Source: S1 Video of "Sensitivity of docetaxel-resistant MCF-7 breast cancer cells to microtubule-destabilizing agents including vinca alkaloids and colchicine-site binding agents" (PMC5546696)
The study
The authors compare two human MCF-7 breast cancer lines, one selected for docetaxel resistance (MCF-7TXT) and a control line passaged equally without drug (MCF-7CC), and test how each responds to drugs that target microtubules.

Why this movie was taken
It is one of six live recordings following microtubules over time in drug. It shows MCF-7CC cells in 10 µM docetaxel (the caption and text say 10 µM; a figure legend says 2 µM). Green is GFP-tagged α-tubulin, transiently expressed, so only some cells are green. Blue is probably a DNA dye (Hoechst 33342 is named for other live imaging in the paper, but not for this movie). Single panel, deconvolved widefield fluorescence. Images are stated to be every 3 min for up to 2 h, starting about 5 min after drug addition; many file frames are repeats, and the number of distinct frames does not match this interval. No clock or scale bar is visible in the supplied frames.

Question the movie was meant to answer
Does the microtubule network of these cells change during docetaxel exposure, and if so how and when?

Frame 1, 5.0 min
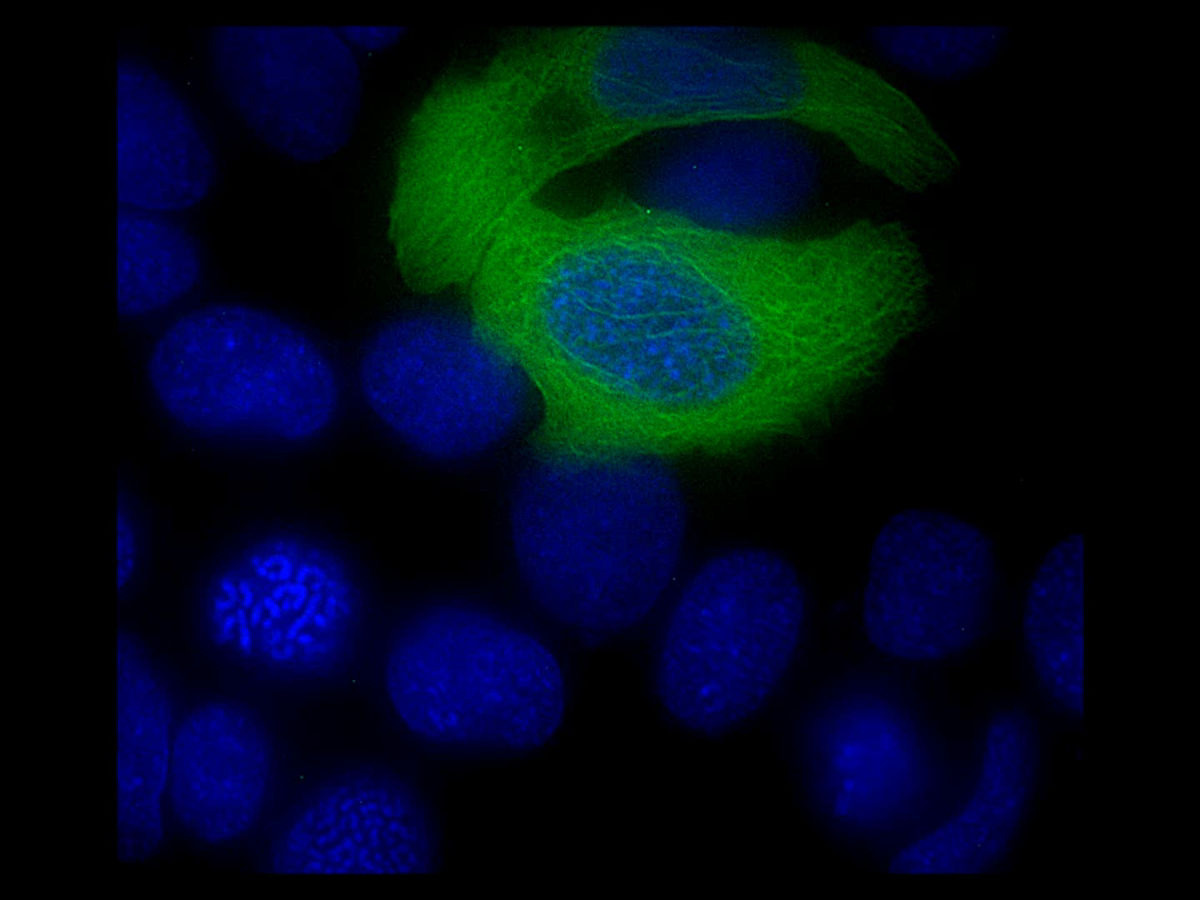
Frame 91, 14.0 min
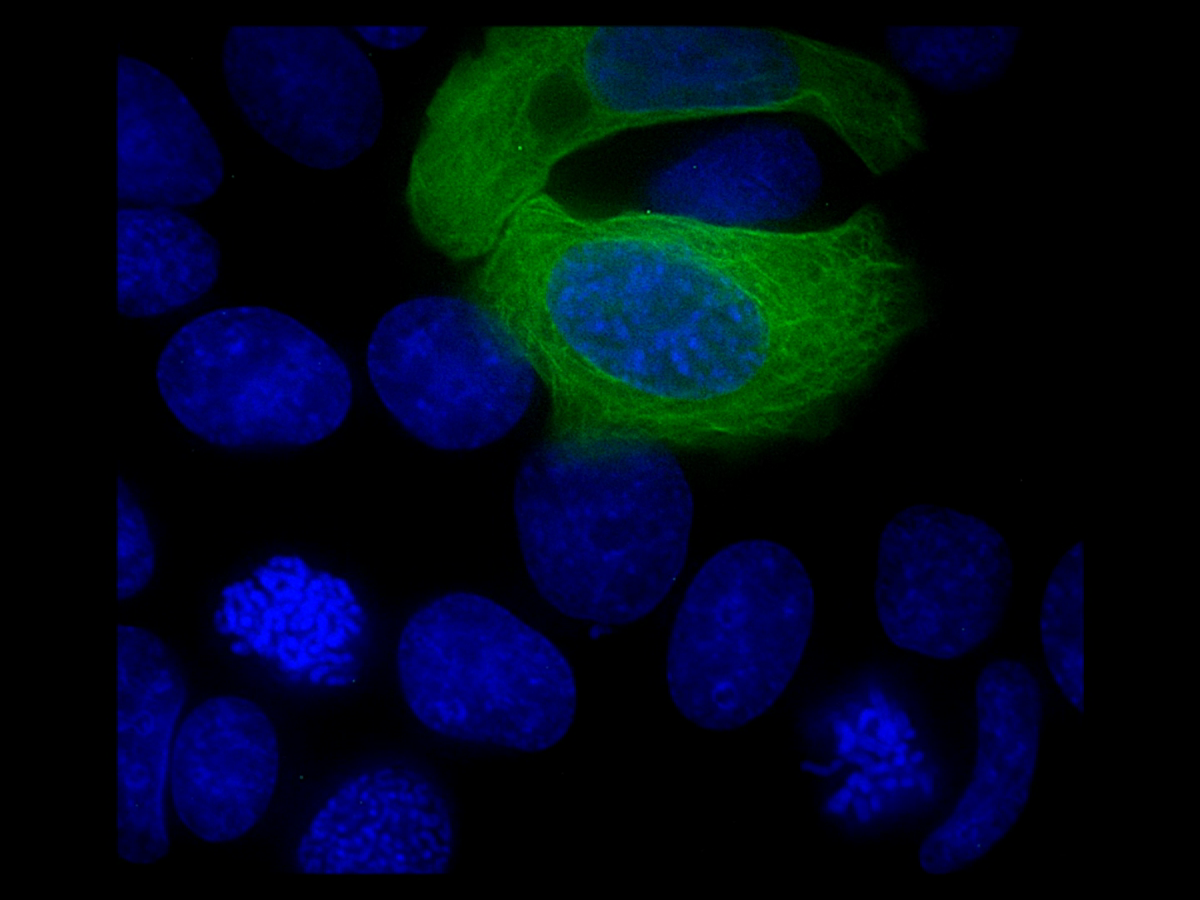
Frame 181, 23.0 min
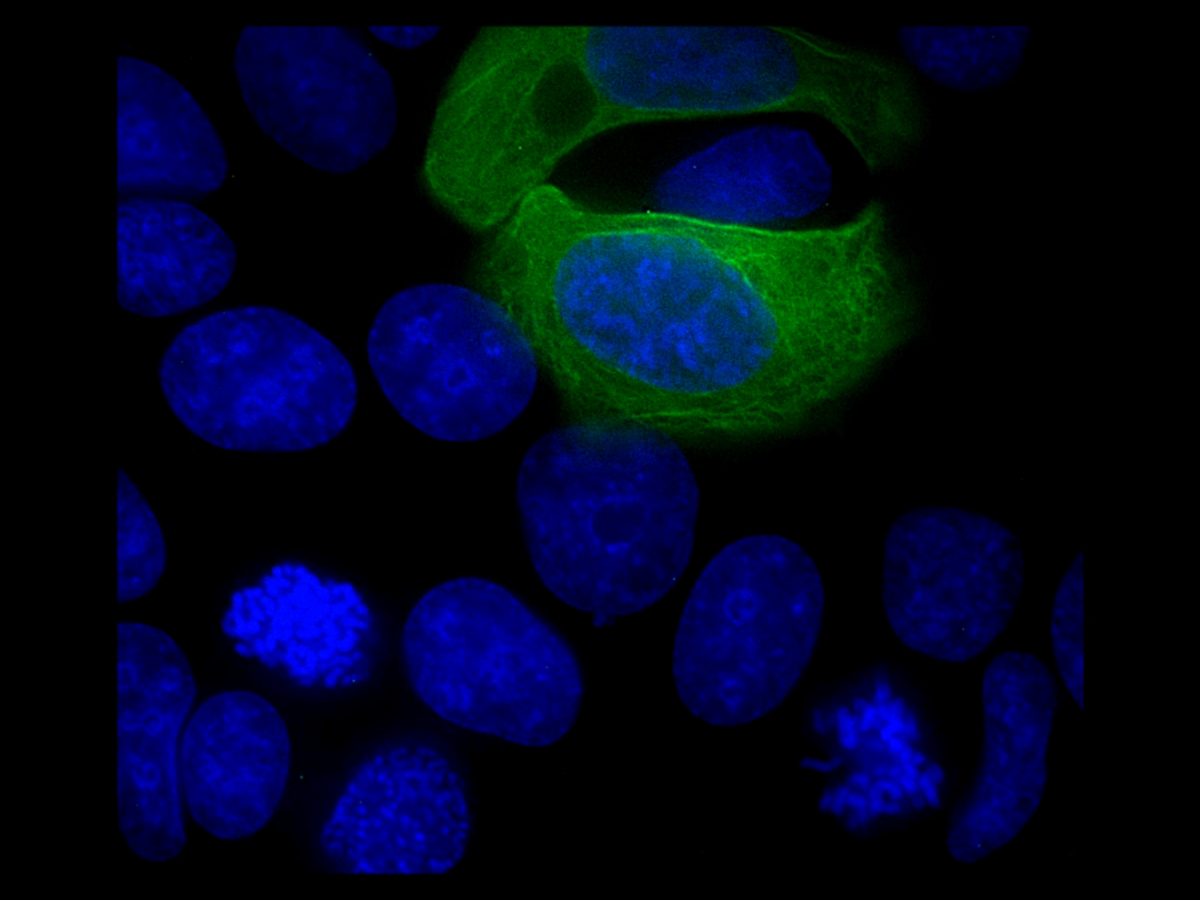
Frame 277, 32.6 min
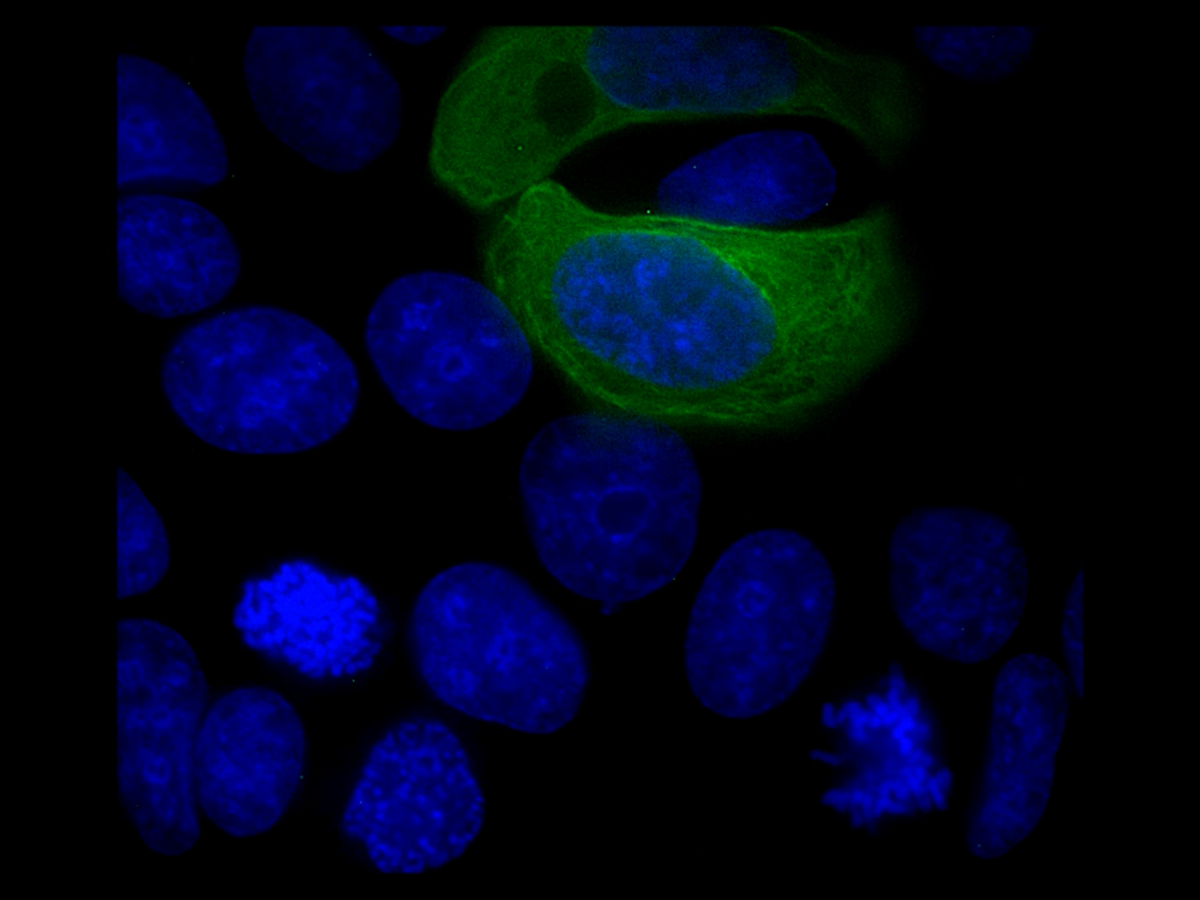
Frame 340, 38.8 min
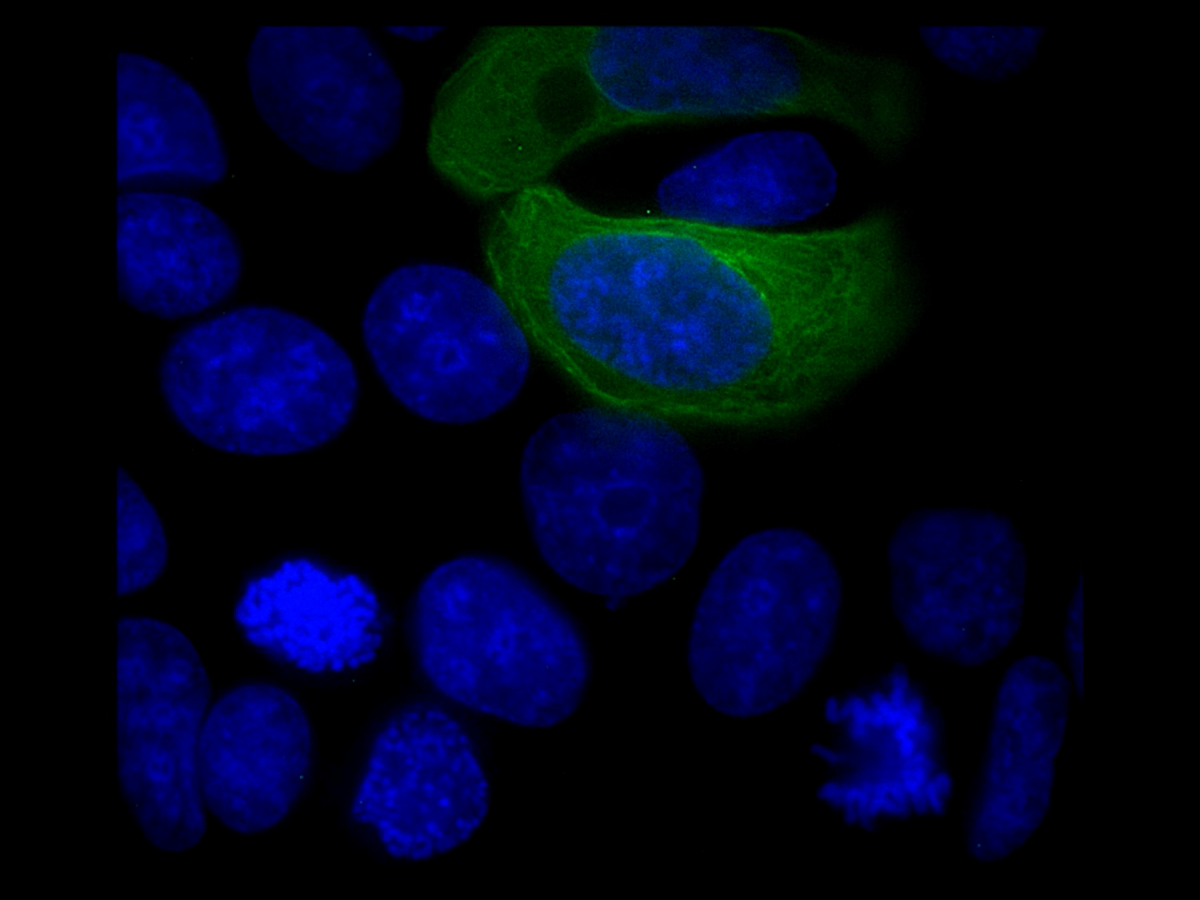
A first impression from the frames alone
A prophase-like nucleus keeps confined granular or thread-like chromatin for nearly two hours. Seen: condensed-looking granules or threads stay within a defined outline, notched for much of the recording, from the first frame to the last. No individual condensed chromosomes or clear envelope breakdown appear while the whole nucleus migrates inward. Established: late prophase is usually much shorter, and microtubule poisons or DNA damage can delay or reverse early prophase in some cells (antephase checkpoint). Inference: the cell may be held before commitment, or may be partly reversing, unlike its two neighbours already past that point. This field would then show two responses to one drug set by cell-cycle position. Slice changes near 63 min prevent a clean reading of condensation.

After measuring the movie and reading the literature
A nucleus that stayed half-condensed for two hours
One cell that looked as if it had begun packing its chromosomes for division stayed at that stage for about two hours, but the chromatin of 5 of 6 other cells checked also kept its pattern for most of an hour, and no recording without the drug, dye or light exists to show the cause.

The tests that would assign a cause cannot be run: there is no recording without drug, dye or frequent light, and no marker for the envelope or mitotic kinases. What follows concerns one clear nucleus.

A normal cell passes from visible condensation to envelope breakdown well within an hour (established knowledge). This unlabelled cell shows condensed threads or granules within a smooth outline in all views from first to last. Its texture exceeds all 9-13 segmented interphase nuclei at 39 of 39 times, sometimes narrowly. The GFP cell's nucleus, coarse and possibly prophase-like, equals or passes it at 7 of 39. The observation is confirmed; the two-hour span relies on inferred timing.

Texture fell over the first half hour, from 0.179 to 0.128, which alone would look like loosening. Pattern matching argues for focus instead: the threads at 8 min return at 63 min (0.84, mirror 0.43), and the granules at 33 min return at 114 min (0.72, mirror 0.38). Other pairs match less well, down to no match for 33 to 63 min, as different planes would give. Clear progress or reversal is unlikely; a mild change is not excluded.

The interpretation is only partly supported. Antephase ends when condensation becomes visible (PMC5007458), so this cell is past it. The contrast with its neighbours is weak too: 5 of 6 other nuclei keep their pattern from 14 to 63 min, including the right prometaphase cell, although 2 of 6 fail to match later. Stasis is neither special to this cell nor universal, and may be normal in interphase. In S2, one of five other movies, a single cell keeps separate condensed chromosomes in a shell for about 47 min before focus is lost.

My best reading, at about even odds, is a prophase stall under combined dye, light and drug stress. Hoechst 33342 is stated to damage DNA by binding and by light (PMC5962532), but the dye is not named for this movie. A docetaxel-specific hold, a slow cell, or an early prometaphase without dispersal remain; the envelope is not visible.

The source paper uses the movie for microtubule bundling only. Fig 7 shows the field unmarked; Fig 2 shows fixed cells at 24 h. The nearest opened paper, PMC11962124, reports prophase-like delays for hours after PLK1 inhibition, with progressive condensation. This is a new case of a known kind. Its practical use is a caution against reading drug timing from such recordings.

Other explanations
1. Docetaxel alone delays prophase exit (about 20%). For: drug throughout; S2 has a partial parallel. Against: no no-drug control; n = 1 clear nucleus. 2. Early prometaphase, envelope gone, chromosomes not dispersed (about 12%). For: the S2 cell has separate chromosomes in a shell; the envelope is not visible here. Against: smooth filled outline with fine threads, unlike both mitotic neighbours. 3. A spontaneously slow or unhealthy cell (about 10%). Nothing here tests it. 4. Coarse interphase or G2 chromatin, or a focus/deconvolution effect (about 5%). For: focus changes texture, and the margin over the coarsest interphase nucleus is at times small. Against: 39 of 39 times above all segmented interphase nuclei, on both sides of the splice. 5. Antephase checkpoint in the strict sense, or clear reversal (about 3%). Against: antephase ends at visible condensation (PMC5007458), and the pattern recurs at matched planes. A mild loosening is not excluded: relative to the interphase median, texture went from 2.1 to 1.7 times at 8/63 min, but from 1.5 to 1.8 times at 33/114 min.

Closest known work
Nearest: PMC11962124 (passages opened). Same: cells delayed for hours in a prophase-like state. Differs: caused by PLK1 inhibition, condensation is progressive, and intact envelope and CDK1 activity were measured. What is left as new: one nucleus in docetaxel, dye and light whose pattern recurs without clear progress; its cause is unknown. PMC5007458 (passages opened): DNA damage in antephase causes cycle exit; its cells lack visible condensation. It cites Rieder and Cole, a checkpoint that reverses the cycle in early but not late prophase (PMC2132863, not opened, title only); a prophase delay from damage is therefore a known kind. PMC5962532 (passages opened): SiR-Hoechst impairs mitotic entry; Hoechst 33342 stated to damage DNA. Differs: no condensed hold in those passages. PMC3819987 and PMC11468280: openings only. Seven searches of titles and abstracts found no docetaxel-held prophase in MCF-7, which does not show absence.

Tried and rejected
Threads-to-granules as decondensation: not supported, since threads return at 63 min with a 0.84 match to 8 min. First registration, frame 91 to 583, failed (0.38); recentred and with free scale it gave 0.66, and 0.84 from frame 31. The template was adjusted after that failure, with the mirrored null run under the same settings. Nuclear swelling: area rose from 14,659 to 18,102 px after the splice and late fits give 3-9% scale, but focus drift is confounded, so not claimed. Envelope from green exclusion: not readable. Freeze of the whole field: rejected as a general claim, since 2 of 6 other nuclei do not match to the late frames.

